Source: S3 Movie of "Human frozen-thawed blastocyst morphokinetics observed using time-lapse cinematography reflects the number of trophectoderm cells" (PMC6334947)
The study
The authors thaw surplus human blastocysts, donated by infertility patients and frozen 5 or 6 days after fertilization, and film them in culture. They then fix and stain the embryos to count cells of the inner cell mass and trophectoderm, and ask whether behaviour in culture is related to cell numbers.

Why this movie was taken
It is one of three representative time-lapse recordings of single thawed blastocysts. A single embryo is seen in a round culture well, in one panel, by transmitted light in greyscale, with no fluorescent marker. The blastocyst lies within its zona pellucida (the outer coat). Embryos were kept at 37 °C in a Primo Vision time-lapse incubator (5% O2, 5% CO2); images were taken every 5 min for 22 h after thawing. The file repeats frames (about 271 distinct images of 1618). No clock or scale bar is visible in the frames checked. This embryo's age at freezing and fertilization method are not stated.

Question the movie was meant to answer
How do the size, shape and appearance of a thawed human blastocyst behave over about a day in culture?

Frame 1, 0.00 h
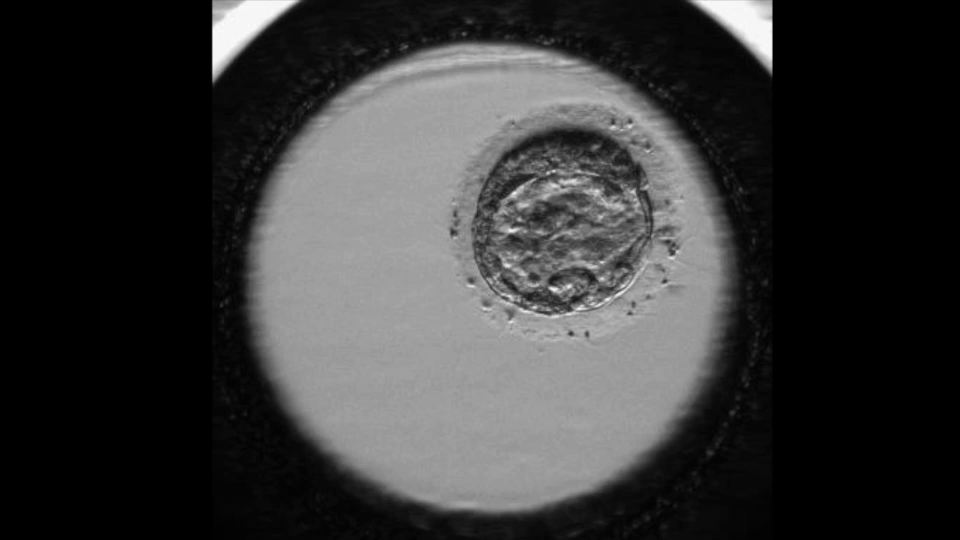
A human blastocyst has two cell populations: the trophectoderm, an epithelium that will contribute to the placenta, and the inner cell mass, which gives rise to the embryo proper and some extraembryonic tissues. In mammalian blastocysts, Na⁺/K⁺-ATPase in the trophectoderm pumps sodium toward the cavity, water follows, and tight junctions keep the fluid in. The blastocoel therefore swells and presses the epithelium against the zona pellucida, whereas a leak or contraction can collapse it. Freezing and thawing draw water out and strain membranes and junctions, so re-expansion tests whether pumping and sealing have recovered. The recording follows that over about a day, before the cells are counted.

At the start the embryo is enclosed in a thick zona, the pale coat around it; the specks on and in the coat are probably remnant cumulus material or sperm. The embryo occupies most of the space inside, with only a narrow gap along one flank, so it is not tightly shrunken. Its interior is folded and granular rather than clear, which suggests a cavity that is incompletely inflated, or cells overlying it. A dense crescent at one side may be the inner cell mass or crowded trophectoderm, and a rounded body opposite may be a cell or vesicle. One still image cannot show viability.

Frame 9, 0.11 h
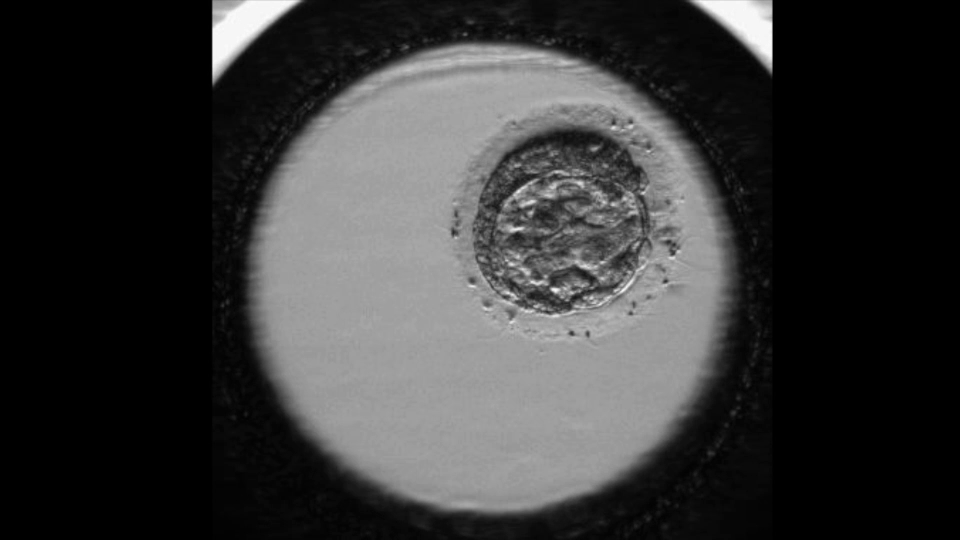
The blastocyst has begun to lose cavity volume within about five minutes of filming. Along the flank beside the end of the dense crescent its wall has already drawn away from the zona, by roughly 2% of the embryo's diameter, while the opposite side stays against the coat. The bright inner contour, which I read as the edge of the cavity, has drawn inward and become better defined, and the crescent beside it looks thicker, as expected when an epithelium is less stretched. The zona keeps its size, so the change lies in the embryo.

Two small rounded bulges now stand out along the retreating flank. They may be trophectoderm cells rounding outward, or blebs, where membrane lifts off a weakened actin cortex. Blebbing can follow osmotic stress, but it can also mark damage. Cortical tension or escape of fluid through strained junctions could draw the wall inward. One step cannot separate these, or establish whether pumping has resumed.

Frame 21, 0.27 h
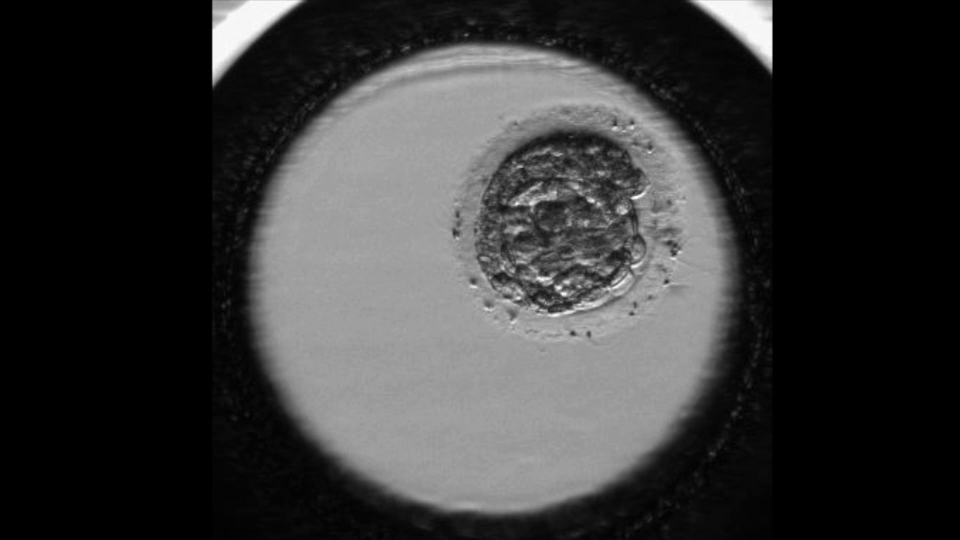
The blastocyst keeps losing cavity volume: the smooth inner contour has broken into a smaller, irregular outline, and cells and folds crowd the middle. The wall has now pulled in from the zona by about 4% of the embryo's diameter at mid-flank and about 8% next to the dense crescent, while the opposite side has barely moved. This is a partial collapse that starts on one side.

The bulges have enlarged progressively, and clear, thin-walled compartments now fill part of the widening gap beside them. Their outer edges stay near the zona as the wall retreats, so they may be blebs, or trophectoderm cells or membrane still attached there while their neighbours withdraw. The intact, specked zona has not shrunk appreciably, so the change lies in the embryo.

Fluid is probably escaping through strained junctions or being expelled by actomyosin contraction, faster than pumping replaces it; continuing osmotic adjustment after thaw could contribute. Blastocysts can recover from such collapses, so this alone does not show lethal damage.

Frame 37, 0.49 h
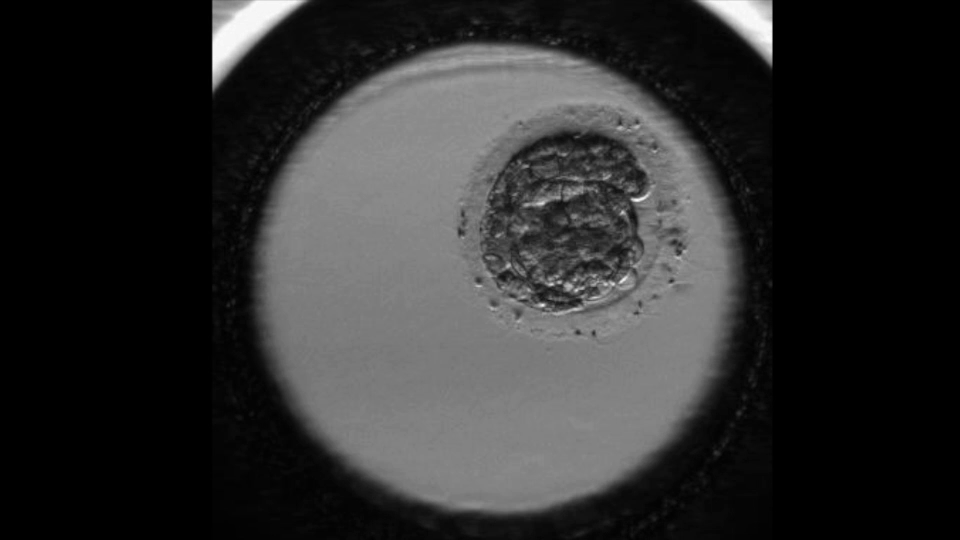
The blastocyst is still collapsing. Its mid-flank wall draws in by a further 3% or so of the embryo's diameter over these 13 minutes, not much slower than before, although next to the dense crescent the withdrawal has slowed to less than half its earlier pace. The opposite wall holds its place against the zona. The clear compartments on the retreating flank have shrunk to a few small rounded vesicles, leaving a cleaner crescent of fluid under the coat. That fits blebs or still-attached membrane being pulled back as actin rebuilds beneath it, although some may simply have ruptured.

The dense crescent has rounded into a distinct lobe, with a sharper notch separating it from the cells below, which suggests cortical tension is gathering cells together. A smooth, creased arc again bounds the central mass, so the inner contour was not lost for good, as my last note implied. It may be slack trophectoderm folded over a reduced cavity. The centre remains crowded with cells, and there is no sign of net refilling yet.

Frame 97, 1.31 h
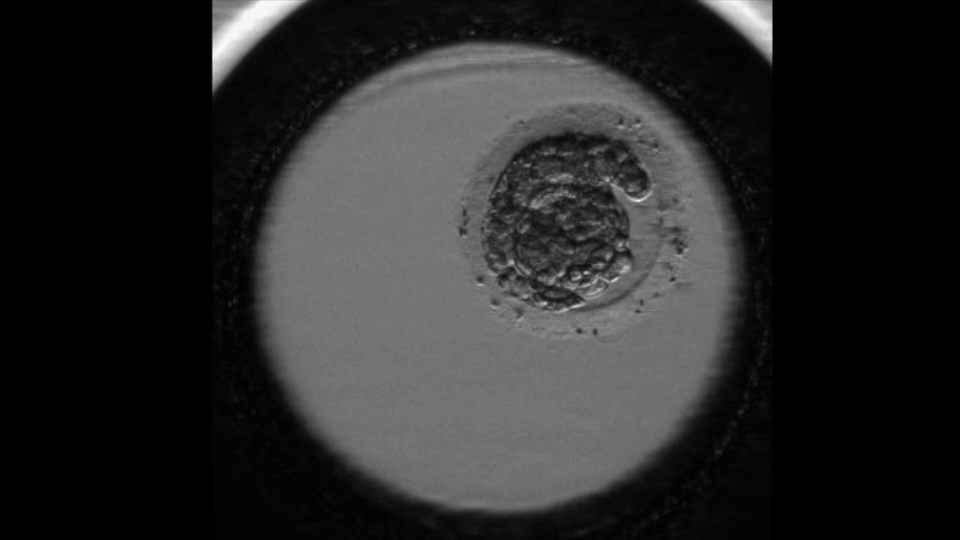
The blastocyst loses more cavity volume, then nearly stops: the mid-flank wall withdraws at a steady pace until about 1.1 h, ending roughly a sixth of the embryo's starting diameter inside its first position, and barely moves over the last ten minutes. The fluid crescent under the zona widens accordingly, while the opposite wall holds its place, probably because cells there still adhere to the coat or have less room to move.

The clear, lens-shaped pocket beneath the creased arc narrows and, after about 1.1 h, becomes granular as cells or folds crowd it; by 1.31 h it is a thin, curved remnant, probably of the cavity, although a fold tilting out of focus could look similar. The notch beside the dense lobe also deepens, and the surface becomes knobbly as individual cells stand out.

Slow, steady shrinkage with cell rounding fits leakage, or cortical actomyosin tension acting on an epithelium that no longer has fluid pressure to stretch it. Pumping may be working without keeping up. The cells remain cohesive, with no widespread breakdown visible.

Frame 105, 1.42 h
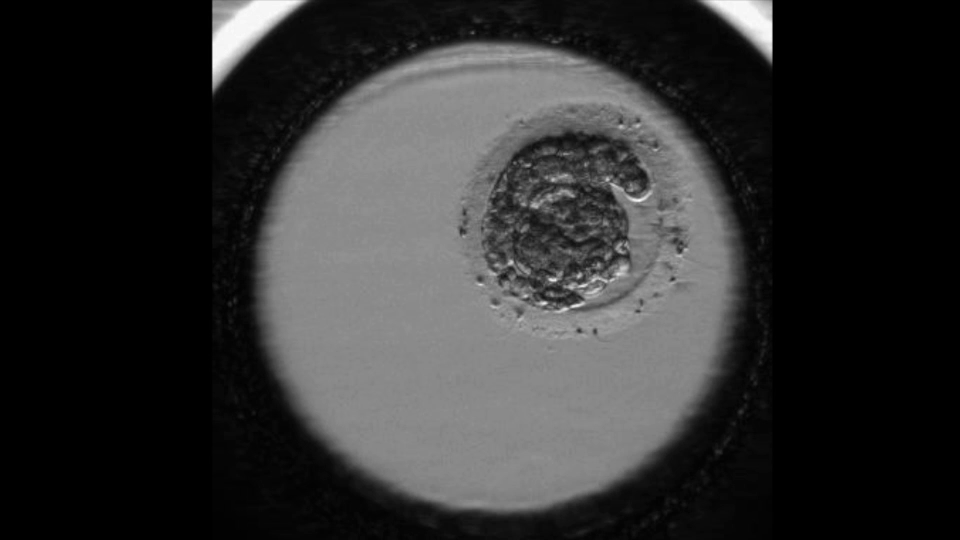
The blastocyst does not shrink measurably over these roughly seven minutes, so fluid loss and refilling are close to balance or each too slow to see. The retracted flank, the fluid crescent under the zona and the notch beside the dense lobe all keep their positions, and the opposite wall stays against the coat. Residual cortical tension and cell-cell adhesion are probably holding the embryo in this compact shape.

Within the central mass, the folds and cell boundaries shift slightly around 1.38 h, and a crease through the middle becomes more distinct. This may be slack epithelium refolding, but the illumination brightens at the same moment, so sharper contrast alone is not evidence of cell activity. A pale arc-shaped pocket is still visible beneath the crease, so a small remnant of the cavity may persist. There is no sign of re-expansion yet.

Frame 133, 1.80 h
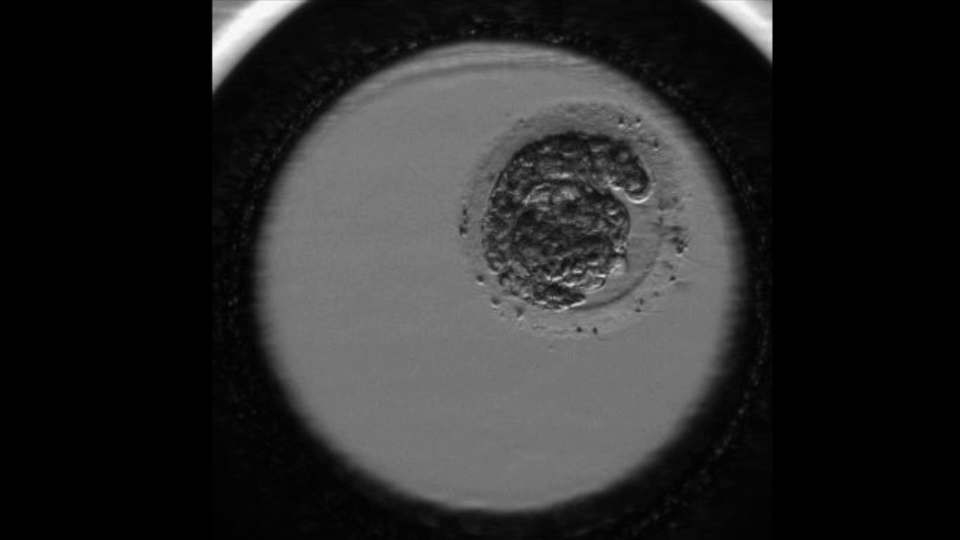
The blastocyst is changing shape without a clear gain or loss of overall volume, so the near-balance between fluid loss and refilling has lasted about 20 minutes more. Its wall remains against the zona on one side and withdrawn on the other, but the central mass has become rounder. Its upper shoulder swells gradually toward the dense lobe and narrows the notch between them, while the arc above the pale pocket becomes more domed and continuous.

Fluid may be starting to collect beneath the slack epithelium, or cells may be pulling together and rounding up under cortical tension. I cannot separate these while the middle stays crowded and the outer boundary has not advanced. Lower on the retracted flank, the clear vesicles become fewer and smaller and the edge draws in slightly, consistent with further bleb retraction, though rupture is possible. The image also dims, so the darker interior is not evidence of compaction or cell death.

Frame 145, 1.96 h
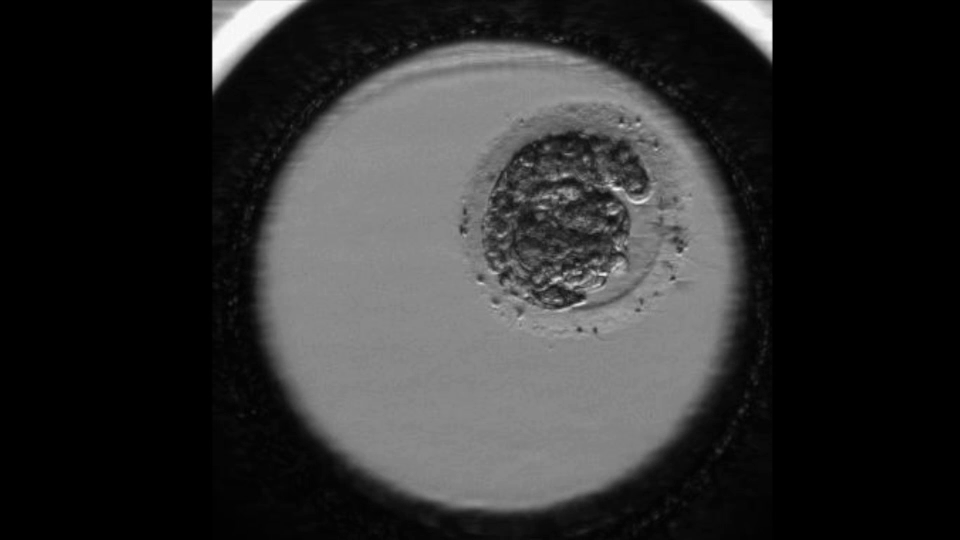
The embryo's overall volume still holds steady, but cells and folds inside it keep moving, so the near-balance between fluid loss and refilling covers a mechanically active tissue. The pale pocket beneath the arc is first indented by folds or cells around 1.88 h. By 1.96 h it is narrower and crowded with granular material, and the smooth dome above it has become flatter and more broken. This weakens my earlier suggestion that fluid was starting to collect there; slack epithelium refolding, or cells pulling closer under actomyosin tension, now fits better. A fold tilting out of the focal plane remains possible, so I cannot say that the last cavity fluid has gone.

The outer wall stays against the zona on one side and withdrawn on the other, and the notch beside the dense lobe barely changes. Adhesion and cortical tension probably maintain this compact shape, with no visible sign yet that pumping is rebuilding enough pressure to push the wall outward.

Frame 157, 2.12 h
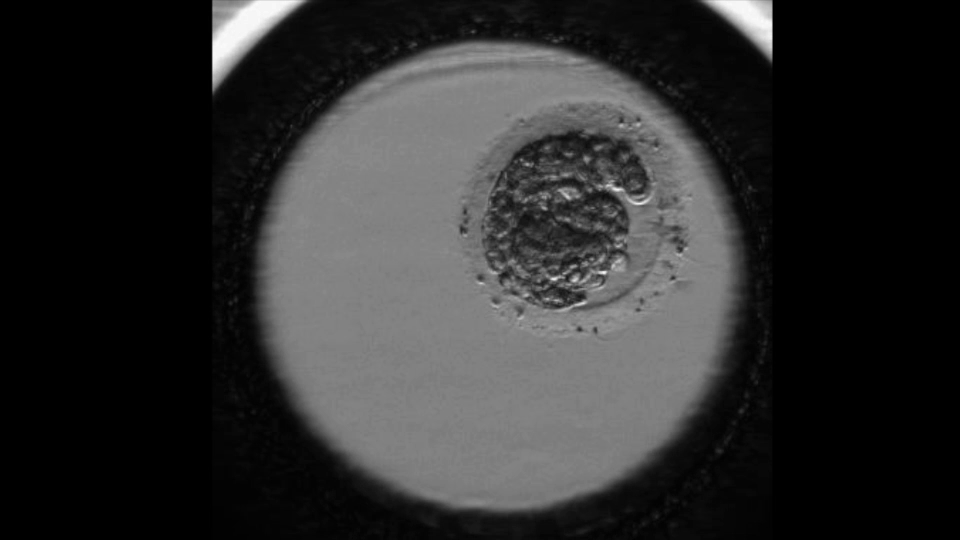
The blastocyst still holds its volume, but the slack tissue inside it keeps refolding. By 2.12 h a sharper oblique fold separates the shoulder beside the notch from a smoother, darker area in the centre. The granular cells around that area rearrange progressively, while the outer wall, the fluid crescent and the dense lobe stay nearly fixed. Local actomyosin contraction and changing cell contacts could move the folds this way without a net exchange of fluid.

The smooth area could be a small pocket beginning to open, or a stretch of epithelium brought into focus, so it is not yet evidence of refilling. The pale pocket under the arc persists as a narrow, irregular gap, so the crowding I described at 1.96 h had not eliminated it.

Near the lower retracted flank, several small rounded bodies become distinct at the last step. They may be fresh blebs, rounded cells or fragments, which suggests that surface remodelling there has not finished.

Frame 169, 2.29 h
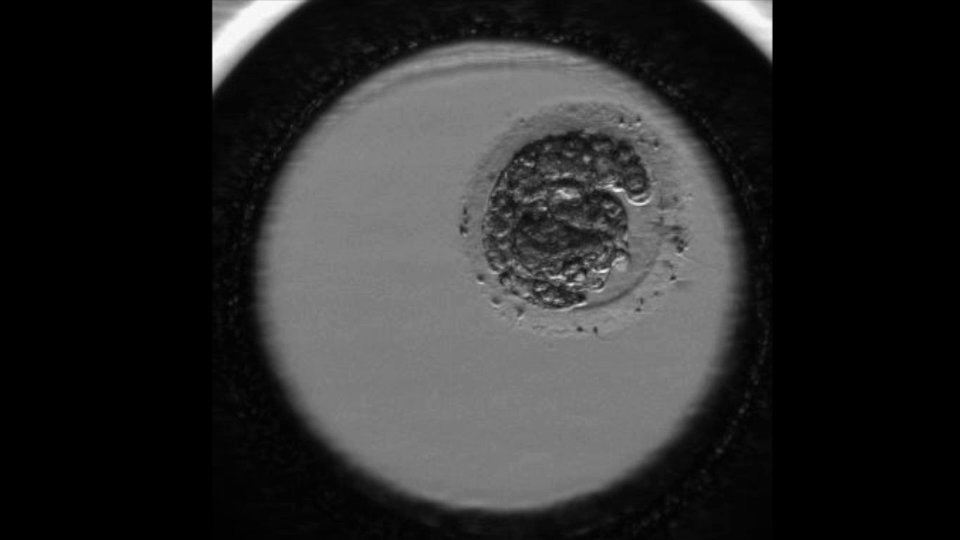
The blastocyst keeps its volume, and the main activity is still refolding of the slack tissue inside it. Around 2.21 h several creases run across the smooth, dark central area, and a continuous curved border becomes clearer around its outer side. By 2.29 h the creases are softer but the border remains. Wrinkling fits a loose sheet of epithelium seen face-on better than a pressurised pocket of fluid, so I now favour that over the opening pocket I raised at 2.12 h, though the sheet could still roof a small cavity.

On the lower retracted flank, the cluster of small rounded bodies rearranges, and a thin, straight edge appears between the clear vesicle and the cells below it by 2.29 h. This may be membrane stretched between neighbouring cells, suggesting local tension, or a bleb edge coming into focus. The outer wall, fluid crescent and notch barely move, so any pumping is not yet producing net expansion.

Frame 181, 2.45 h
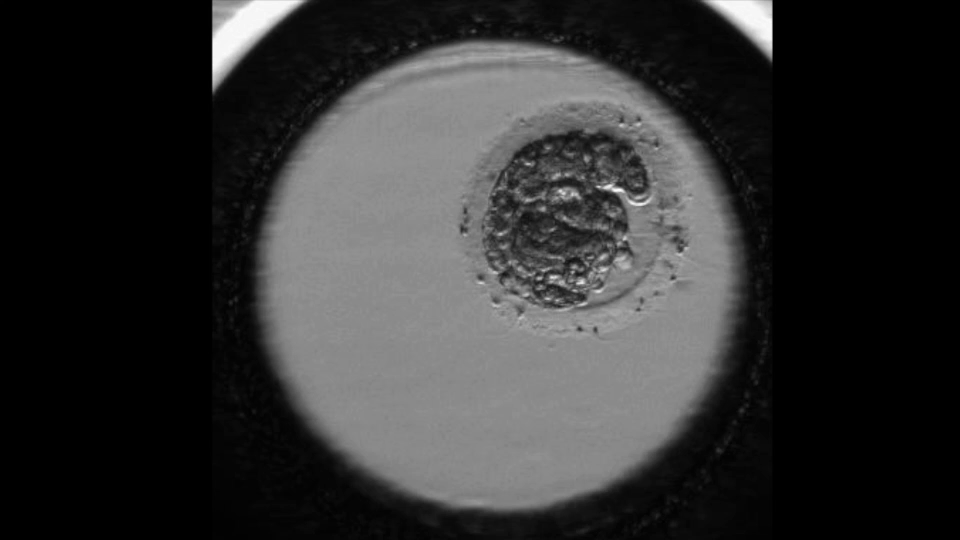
The blastocyst still holds its volume, with the outer wall, fluid crescent and notch almost unchanged, so any pumping is not yet producing net expansion. The pale pocket beneath the arc becomes rounder from about 2.37 h, and by 2.45 h it is a compact, domed area with bright granular texture. It could be a little trapped fluid rounding up, or a cell or fold bulging into view. Brighter illumination from 2.37 h exaggerates its contrast, so I do not read it as refilling. The smooth central sheet keeps its curved border, consistent with slack epithelium that has not been stretched again.

On the lower retracted flank, the thin straight edge gives way to separate rounded bodies, including a darker one set further inward. The neighbouring clear vesicle keeps its size and starts to bulge slightly further from the flank. This weakens the idea of a lasting membrane bridge under tension; bleb turnover or cells rounding up fits better, though shed fragments are possible.

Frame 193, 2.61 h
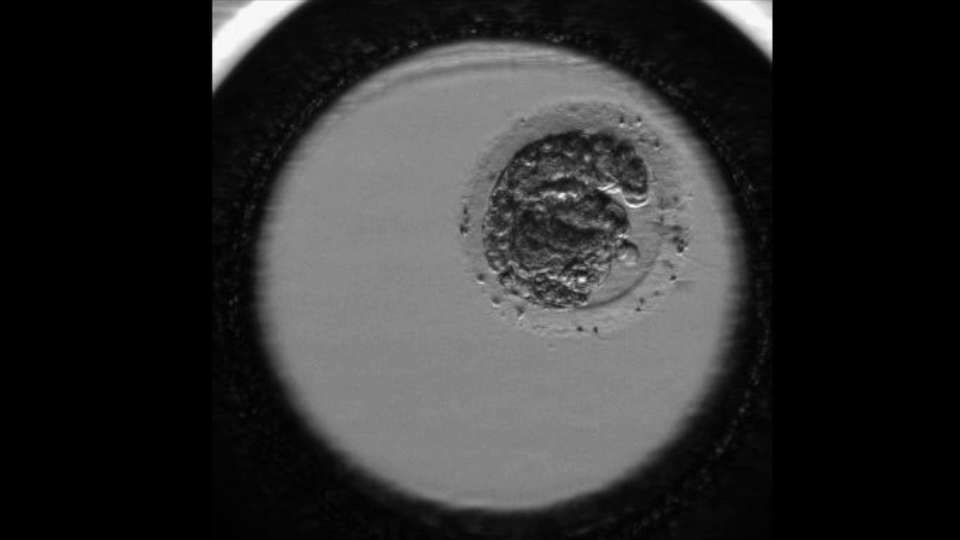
The blastocyst keeps its volume while remodelling its slack surface, and most of the visible change falls in the last step, between about 2.56 and 2.61 h. The domed area beneath the arc flattens gradually from 2.53 h, then becomes a narrow, bright strip. A stable pocket of trapped fluid is therefore less likely; a fold or cell that bulged briefly and was drawn back fits better, though tilt could contribute.

On the retracted flank, the clear vesicle bulges further into the fluid crescent and its outer edge becomes rounder, as expected of a bleb or swollen cell whose internal pressure rounds its membrane. Below it, the separate rounded bodies merge into a granular patch behind a thin curved edge. This may be blebs retracting or cells flattening together, but softer focus at 2.61 h could also blur their boundaries. The flank itself does not advance into the fluid crescent, so net re-expansion is still not visible.

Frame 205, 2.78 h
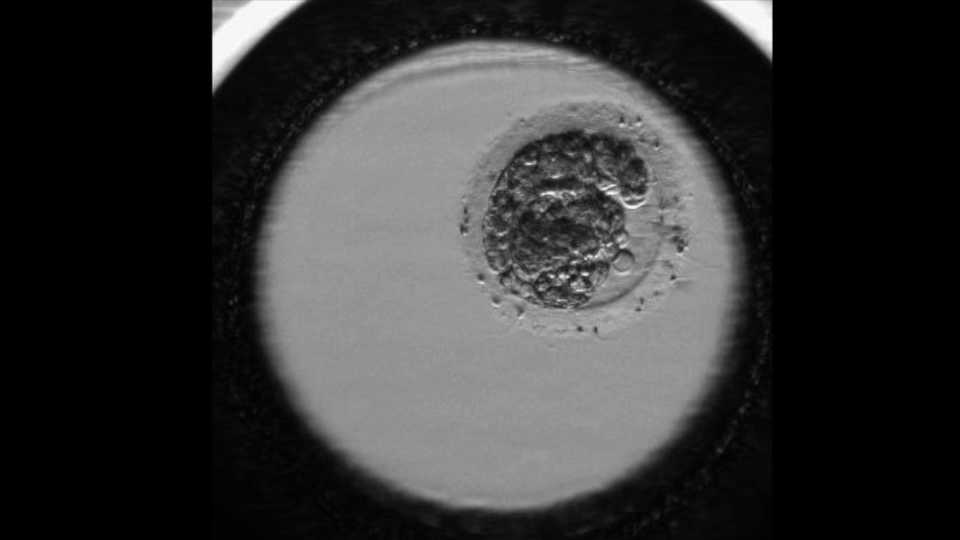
The blastocyst keeps remodelling its retracted surface without refilling: its wall does not advance into the fluid crescent, and the opposite side stays against the zona. By 2.70 h the granular patch on the lower flank has resolved into separate rounded bodies, and by 2.78 h these form a tighter cluster. Their return argues against my suggestion at 2.61 h that they had merged. Softer focus may have hidden them, or cells may be blebbing again as the actin cortex detaches and reattaches.

The clear vesicle shifts slightly along the flank and becomes almost a complete circle, with a smaller rounded body next to it. A bleb with a narrowing neck could look like this, but so could a swollen cell or fragment, and detachment is not established.

In the centre, the pale oblique fold shortens and then breaks into finer creases, fitting slack epithelium being refolded by contraction. Brighter illumination at 2.78 h sharpens this texture, so it is not evidence of recovered pumping.

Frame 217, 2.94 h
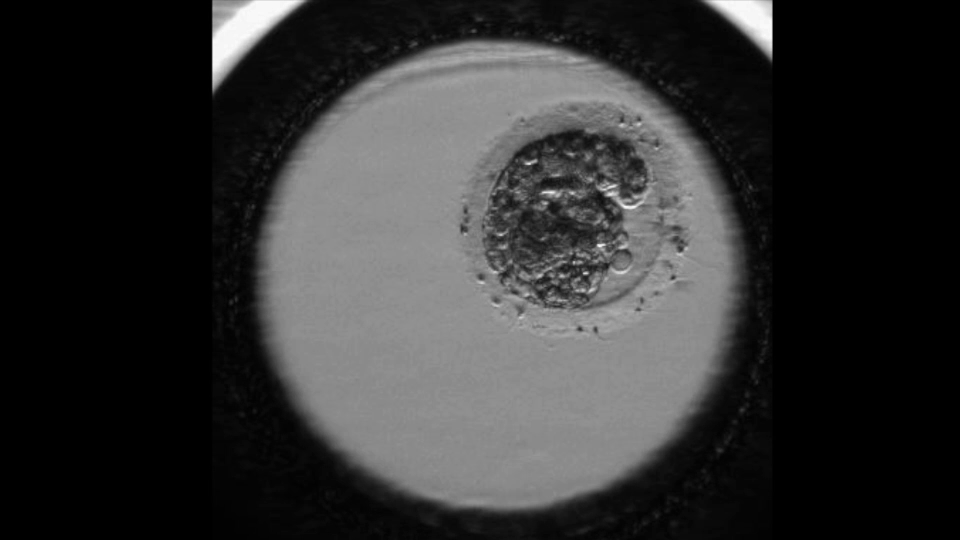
The blastocyst still holds its compact volume while its surface and inner folds remodel: the retracted wall does not advance into the fluid crescent, and the dense lobe and its notch stay put. On the lower flank, the tight cluster of rounded bodies gives way by 2.86 h to fewer, larger-looking ones, then by 2.94 h to a granular patch below an oblique crease. This second loss of the bodies fits repeated blebbing and retraction as cortical actin detaches and reattaches, although cells shifting in depth, and the dimmer last image, could also hide them.

The clear vesicle stays round and beside the flank, and the smaller body next to it becomes better defined by 2.86 h. The vesicle's persistence suits a swollen cell or retained fragment better than a short-lived bleb.

Beneath the notch, a pale oval area emerges at 2.94 h as the bright strip under the arc shortens. That is probably slack epithelium refolding; a small fluid pocket is possible, but nothing shows net refilling.

